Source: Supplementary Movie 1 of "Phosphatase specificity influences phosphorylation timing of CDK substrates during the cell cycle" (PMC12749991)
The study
The authors work in fission yeast (Schizosaccharomyces pombe), a rod-shaped yeast. They use an auxin-inducible degron to remove one of four phosphatases at a time (PP2A-B55, PP2A-B56, PP1 or CDC14) and ask which phosphorylation sites each one acts on and what role each plays in the cell cycle.

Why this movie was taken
It is part of checking how cells behave once a phosphatase is removed. Here both catalytic subunits of PP1 (Dis2 and Sds21) carry the degron and auxin is used to degrade them. A companion movie shows a control strain given auxin. This is a single-panel bright-field time-lapse of live cells, with no fluorescent marker; in the paper's time-lapse work, cells sit on thin agarose pads at 100X. The printed clock runs from 0 to 390 min over 40 frames, so about 10 min per frame. Scale bar 5 µm. The exact moment of auxin addition relative to 0 min is not stated.

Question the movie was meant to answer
What happens to the size, shape and division of the cells over several hours after PP1 is degraded?

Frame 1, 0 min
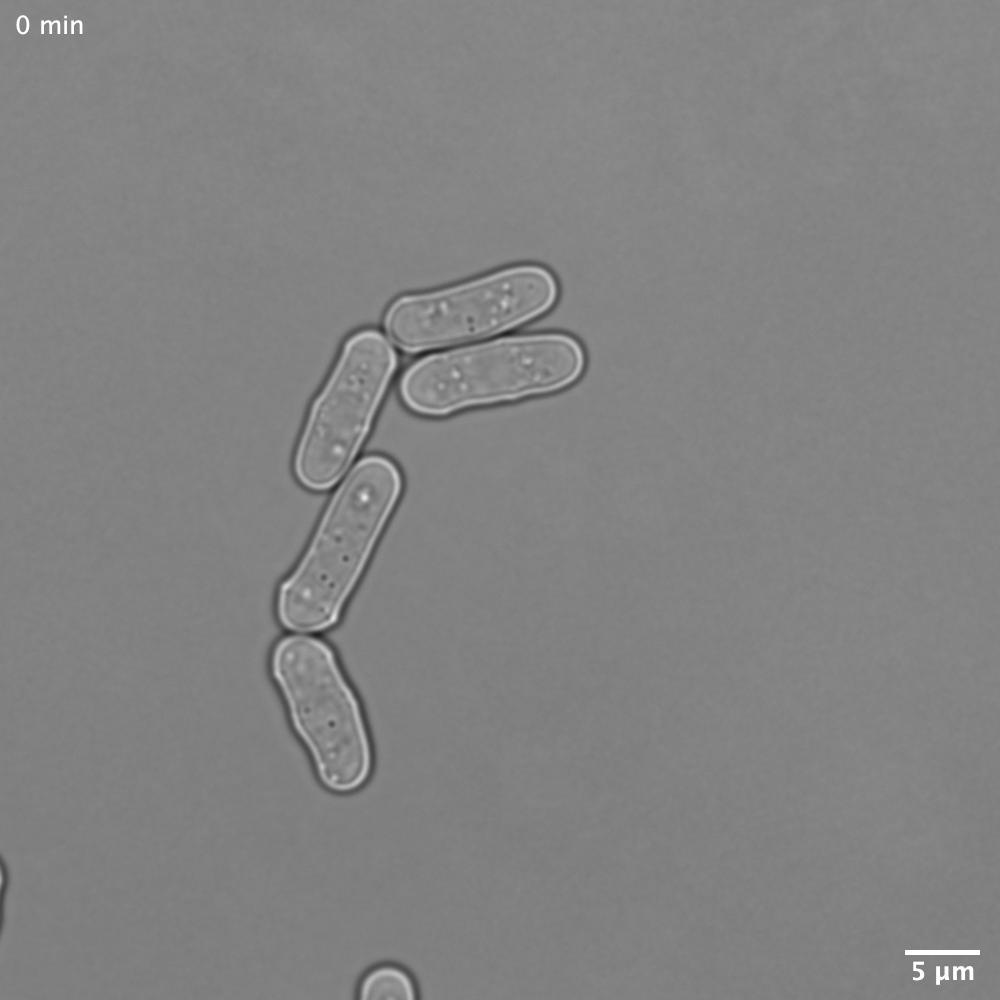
These are fission yeast, walled rods that grow only at their tips, where polarity proteins and actin direct new wall, while the middle keeps a constant width. In wild-type cells, CDK activity rises as the cell elongates and drives mitosis at about 14 µm. Phosphatases then remove CDK phosphorylations, an actomyosin ring closes, and a septum is built and digested to free two daughters of about 7-8 µm. PP1, whose catalytic subunits are Dis2 and Sds21, is one of these phosphatases. From other work, Dis2 silences the spindle checkpoint [PMC2791888], and PP1 also supports chromosome segregation and mitotic exit and influences polarity. Degrading both subunits tests which of these steps fail, and whether growth continues without division.

For now the cells look essentially normal. The five complete cells are rods about 11-13 µm long and just under 4 µm wide, and none shows a septum, so they are probably in interphase, although bright-field cannot exclude early mitosis without a nuclear marker. Small shoulders in the wall near some ends are probably scars from earlier divisions, and give several cells a slightly waisted outline. The two cells meeting end to end may be sisters. The granules are probably lipid droplets and vacuoles. Because the time of auxin addition is unknown, normal shape does not prove PP1 is still present.

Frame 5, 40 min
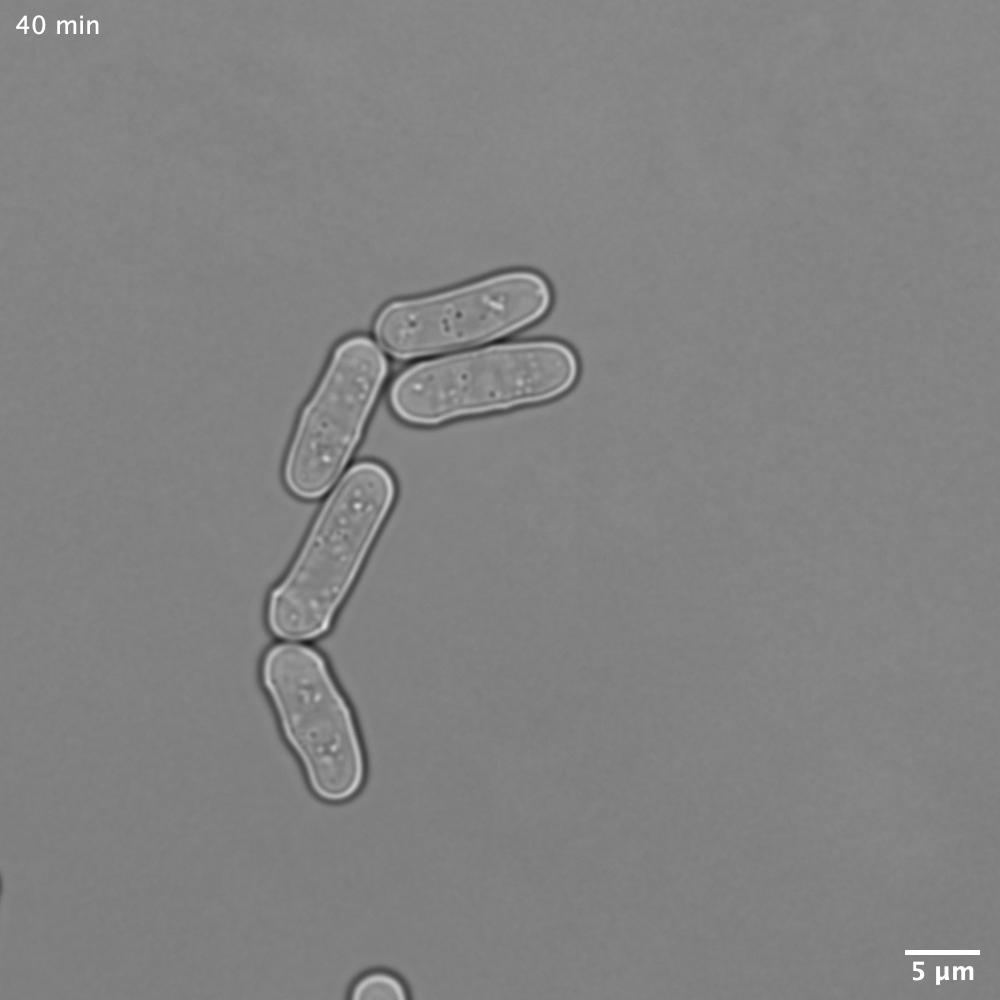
The cells have almost stopped elongating and none is dividing. Each of the five gains only about 0.1-0.2 µm in length in 40 min, whereas a newborn cell of the auxin-treated control strain adds roughly 2.5 µm in a similar time. Fast wall insertion at the tips has therefore nearly ceased. The rods are not quite static, however: all five also become about 0.05-0.1 µm wider, and the axes of the two side-by-side upper cells move apart by about the same amount, as if each were pushing the other away. The widening is still small, but a control cell keeps its width constant. No septum has appeared.

The cytoplasm is not frozen: the granules keep changing places from frame to frame, consistent with living cells whose organelles still move, while the intact outlines argue against lysis.

PP1 loss is the likely cause, because control cells given auxin grow and divide, although a fault of this particular pad is possible. Fission yeast also slow or halt volume growth during mitosis [PMC8221806], so a mitotic delay could contribute, though all five cells pausing together would be surprising in an unsynchronized culture. Separating these needs a nuclear or spindle marker.

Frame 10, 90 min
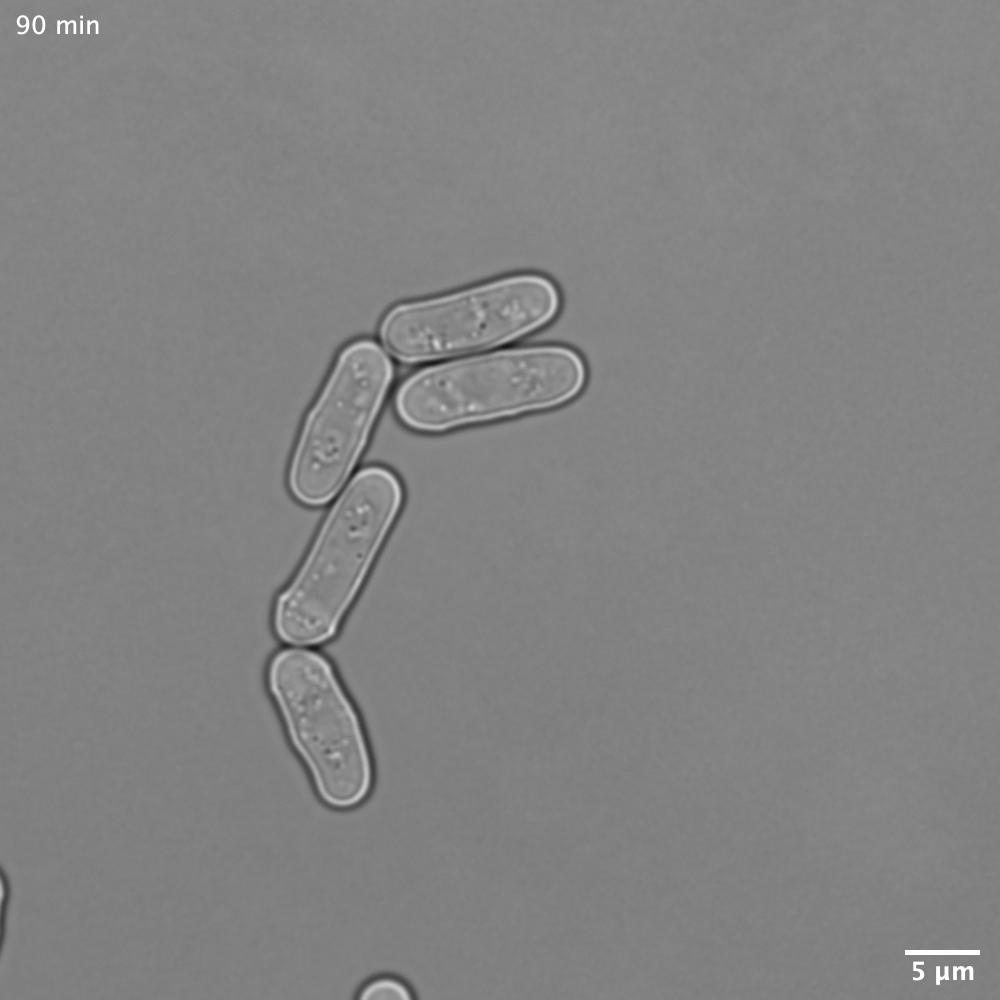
Tip elongation stays nearly stopped, but the cells are slowly widening instead. Over these 50 minutes they gain at most about 0.2 µm in length, while their width rises by about 0.03-0.15 µm, most clearly in the upper pair and the cell beside it. Since the start, volume has risen by roughly 7-17%, estimated by treating each cell as round in cross-section. The two upper cells' axes are now nearly 0.3 µm further apart, and focus alone would not move the centres of cells. So wall is still being added or stretched, but it is no longer concentrated at the tips. No septum forms.

In other work, inhibiting the polarity kinase Orb6 likewise stops elongation and widens cells [PMC6367570]. By analogy, PP1 loss has probably disturbed the polarity machinery that focuses Cdc42, actin and secretion on the tips, which this movie cannot test directly. An ordinary mitotic pause would also normally have ended by now, although a prolonged mitosis after PP1 loss remains possible.

The granules keep redistributing, and the smooth, full outlines suggest that the wall and turgor hold.

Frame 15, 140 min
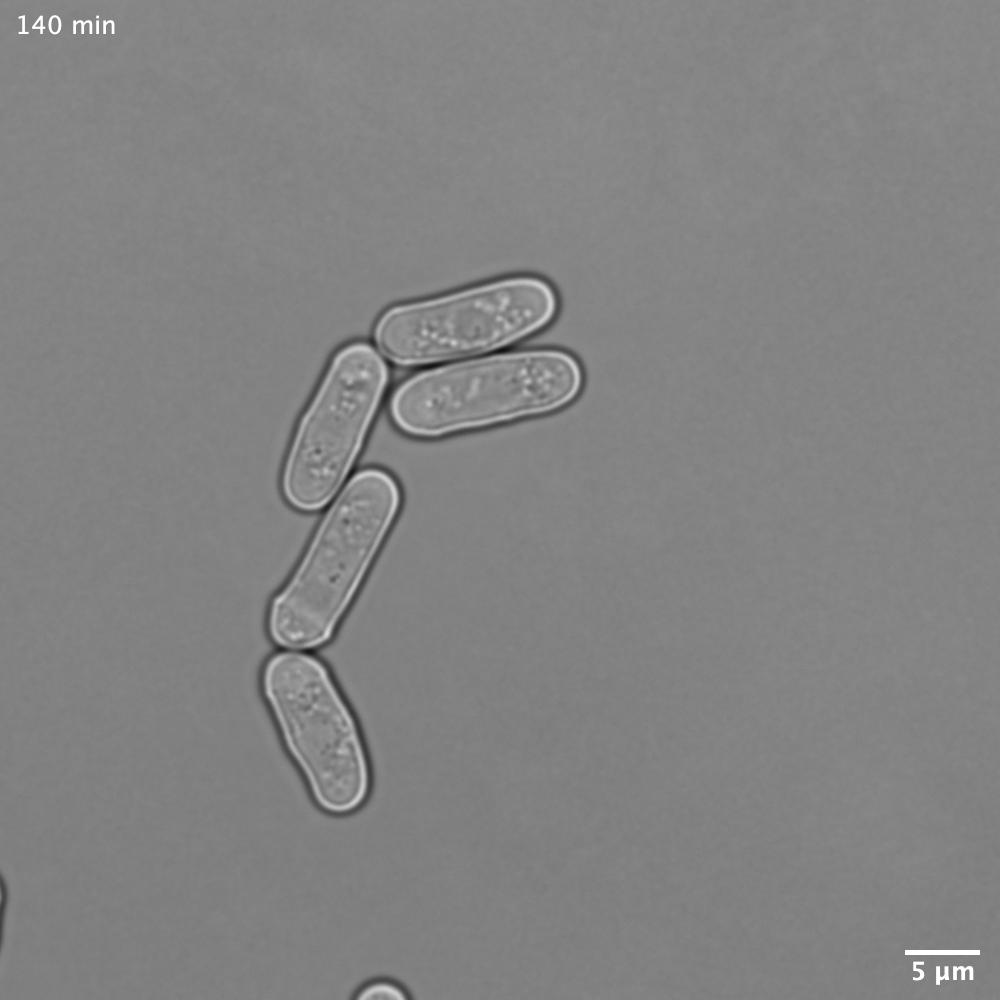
The cells pass a whole control cell cycle without dividing. In the auxin-treated control strain, daughters freed by 30 min elongate, build septa and separate again by 150 min, but by 140 min none of these five cells has built a septum. Each has gained only about 0.1-0.2 µm in length since 90 min.

They nevertheless continue to widen, by another 0.05-0.15 µm, and their estimated volume is now about 12-24% above the start. This is not a classic division block, in which tips keep growing and rods become long. Nor is it a complete growth halt: expansion is slower than in the control and spread over the cell surface instead of focused at the tips. The waists and hollows in the outlines are becoming shallower, which fits yielding or growth of the side walls.

In the uppermost cell, granules surround a single smooth, round central area from about 120 min, probably the nucleus. This argues against separated daughter nuclei, but fission yeast keep their nuclear envelope through mitosis, so it cannot exclude early mitosis.

Granules still change places throughout. In other work, energy-starved yeast cytoplasm stiffens, so this suggests the cytoplasm remains fluid, though passive motion makes it weak proof of viability.

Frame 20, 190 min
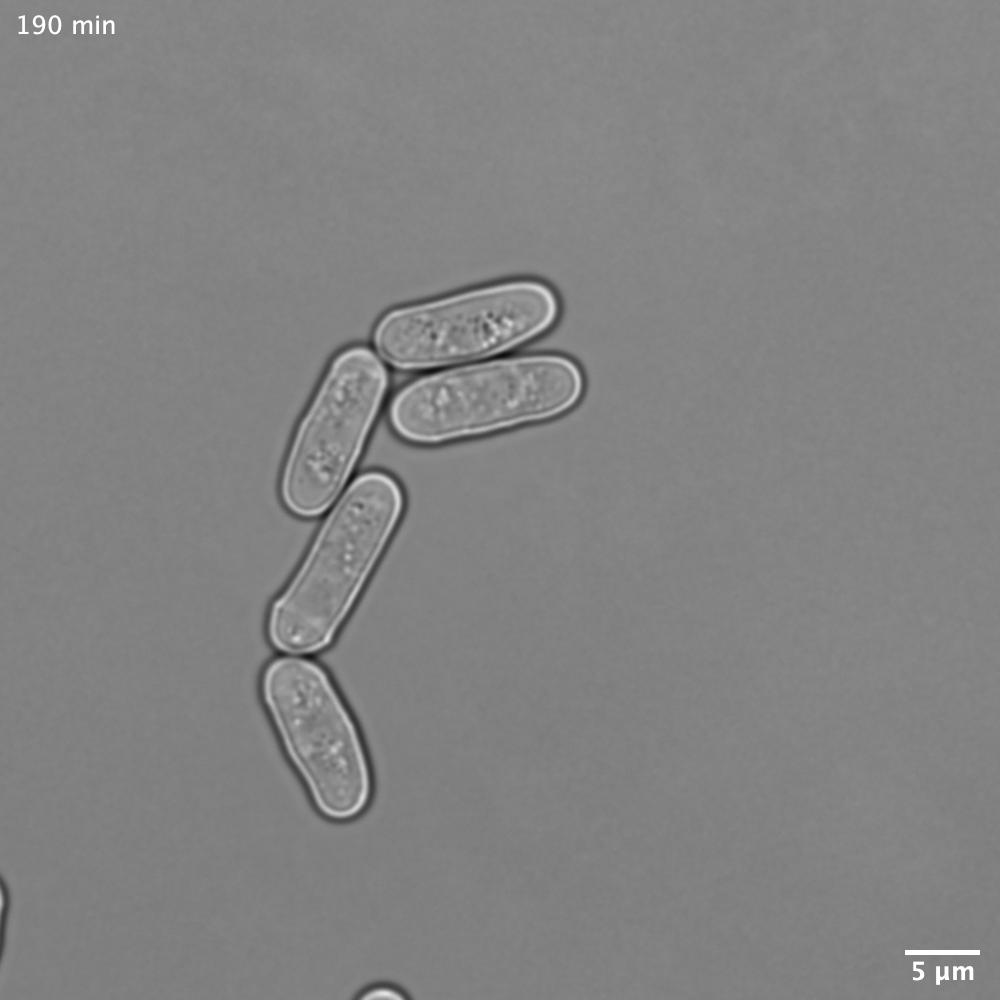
The cells continue the same altered growth: almost no elongation, steady widening and no division. Over these 50 minutes each rod lengthens by only 0.1-0.2 µm and every one widens by about 0.1 µm, so width gains about as much in absolute terms as length. The rods are now about 4.1-4.3 µm wide, against 3.7-3.95 µm at the start, and their estimated volume has risen by 20-30%. They do not round up into spheres, but expansion has lost most of its tip bias. In other work, loss of polarity landmarks such as Tea4 in cells already weakened for Cdc42 activation produces this kind of isotropic-like growth [PMC6080602], so a polarity defect is the favoured guess. Turgor stretching an undefended side wall could contribute.

In the cell with the prominent shoulders near one end, a faint line crosses at that level in some frames. It is probably the rim of an old division scar: it lies far from mid-cell and does not mature as control septa do within about 30 min.

Granules clustered at one end of the second-uppermost cell become more evenly spread, consistent with a still-fluid cytoplasm, although a small focus shift could contribute.

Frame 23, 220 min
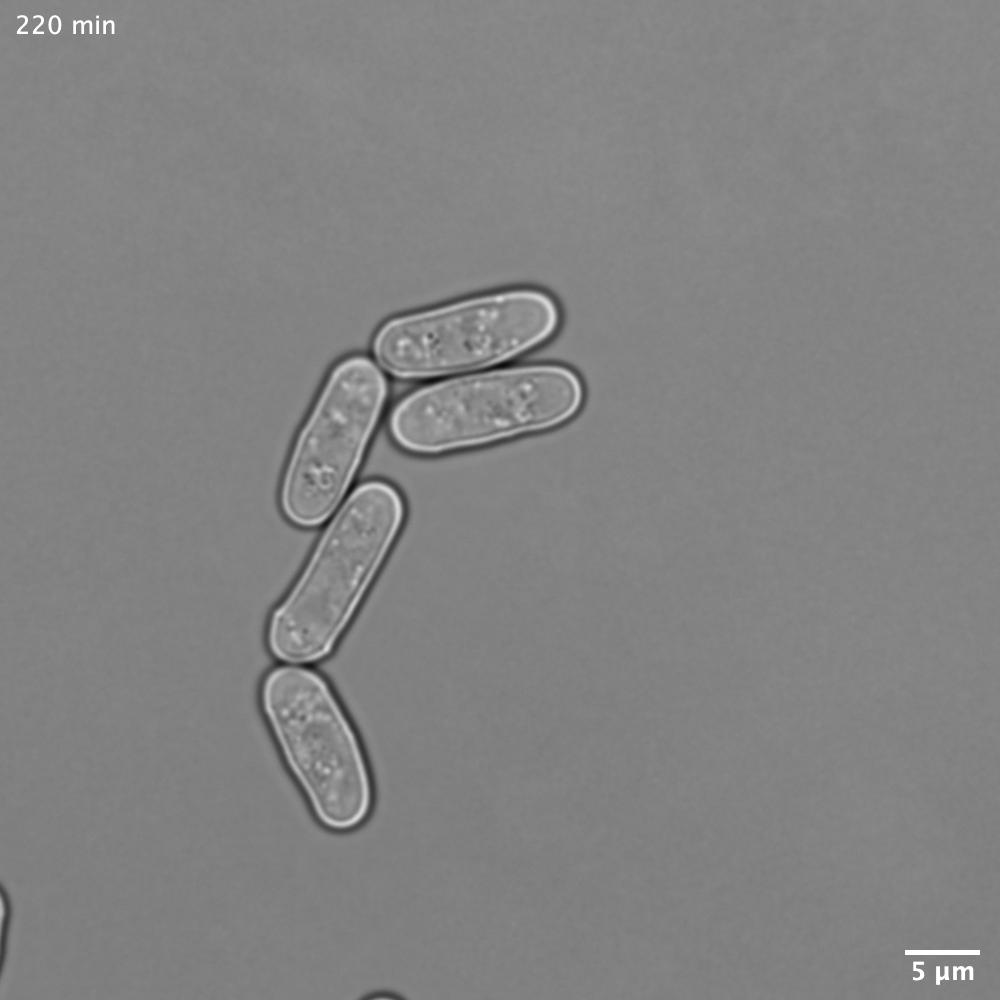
Division stays blocked and the slow expansion is now tapering off in most cells. Between 190 and 220 min lengths change by less than 0.1 µm. The uppermost cell still widens by nearly 0.1 µm and the lowest by about 0.05 µm, but the other three barely change. No tip sharpens, branches or bulges, so the cells have not chosen new growth sites. Polarity proteins may still mark the old tips, but if so they no longer drive rapid elongation there.

In the second-uppermost cell, granules border a single smooth, rounded central area at 210 min, probably the nucleus, as suggested earlier for its neighbour. A similar rounded area shows near the middle of the lowest cell at 220 min. This would fit cells that have not completed nuclear division, though it cannot separate interphase from a blocked mitosis, and the area in the second-uppermost cell is less distinct again by 220 min.

Granules still rearrange within 10 min, gathering near one end of the cell beside the upper pair. Because focus also alters their contrast, their coarser look in the uppermost cell is not good evidence of vacuole fusion or lipid build-up.

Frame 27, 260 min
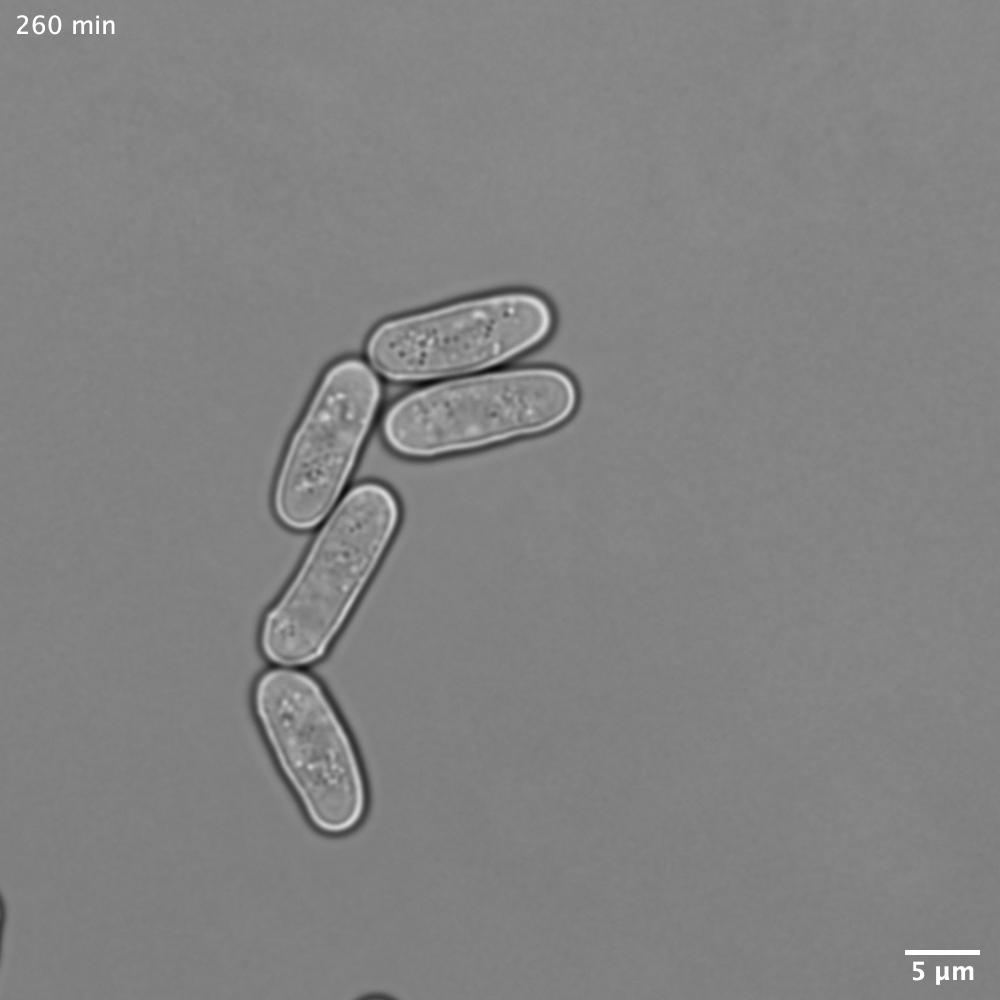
The cells remain undivided, and the remaining expansion is now uneven. By 260 min the two end-to-end cells have each widened by a further 0.05-0.07 µm since 220 min, while the upper pair and the cell beside it are nearly steady. The neighbours record this slow expansion: the axes of the two upper cells now lie about 5.05 µm apart, against 4.4 µm at the start, and have become slightly more parallel, while the lowest cell has turned by two to three degrees. Cells swelling sideways push one another apart in this way, whereas the control colony spreads mainly by tip extension and division. Their full outlines suggest that turgor is still present, so what is missing is probably the focusing of wall synthesis and loosening at the tips.

Inside, the granules still change places without any lasting direction. In the cell beside the upper pair, the cluster near one end loosens by 230 min and granules occupy more of the cell's length, so it was not a stable, polarized store. The lowest cell again shows a rounded, smooth central area at 230 and 250 min, probably its nucleus, but this does not reveal its cell-cycle stage. The darker granules in the uppermost cell at 260 min could reflect focus rather than new storage bodies.

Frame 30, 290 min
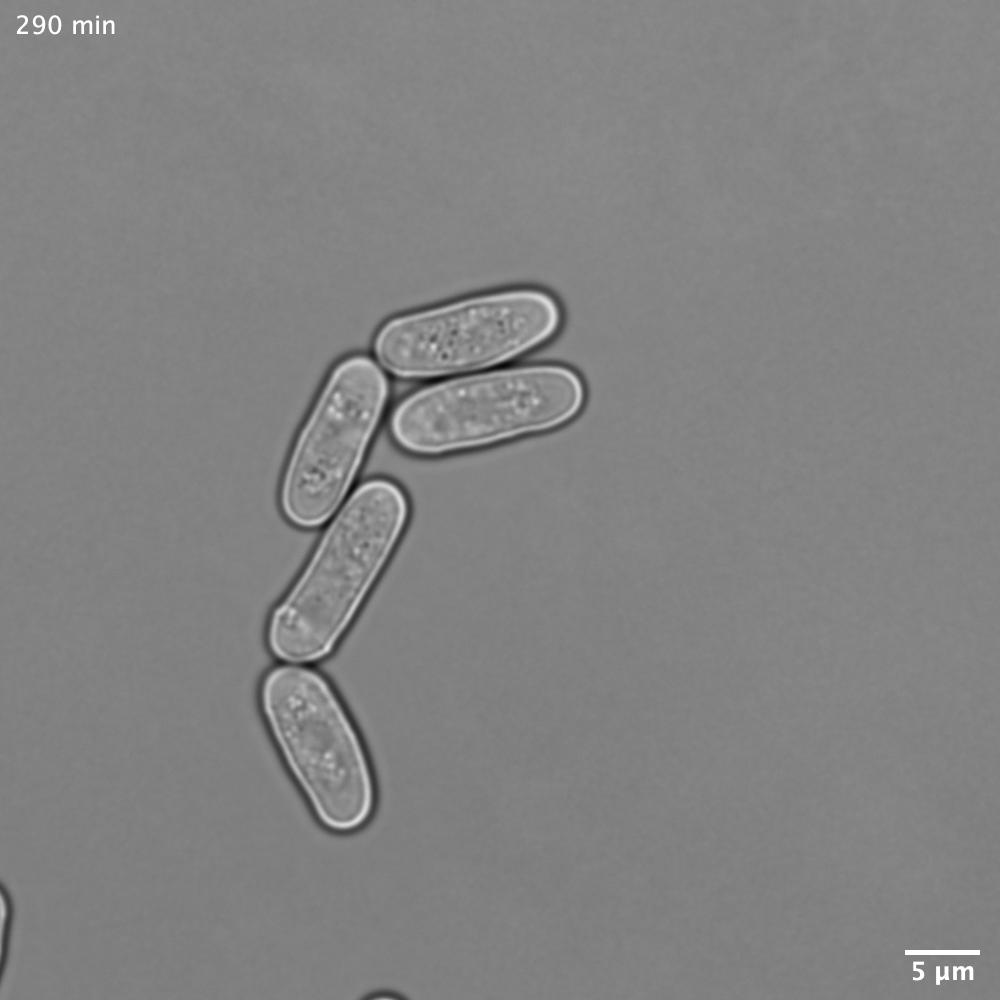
The block to division continues, and only the two end-to-end cells still expand measurably. From 260 to 290 min each of these widens by about 0.05-0.07 µm and lengthens by nearly 0.1 µm, while the upper pair and the cell beside it hold their size. The lowest cell's hollow flank has largely filled out since the start. None has built a septum, and all keep full outlines.

The interior now gives slightly better evidence about nuclear division. In the lowest cell, granules lie on either side of one smooth, rounded central area from 270 to 290 min. Its repeated appearance makes it likely to be the nucleus, and argues against two separated daughter nuclei. In other work, interphase microtubules centre the nucleus, whereas several mutants arrested in mitosis move it toward one end [PMC7814194]. A central position therefore leans slightly toward interphase, but a nucleus that simply stayed put, or one blocked in early mitosis, would look similar.

The cell beside the upper pair has granules on both sides of a clearer middle by 290 min, perhaps also around a nucleus. Granules still rearrange between frames, so the cytoplasm probably remains fluid.

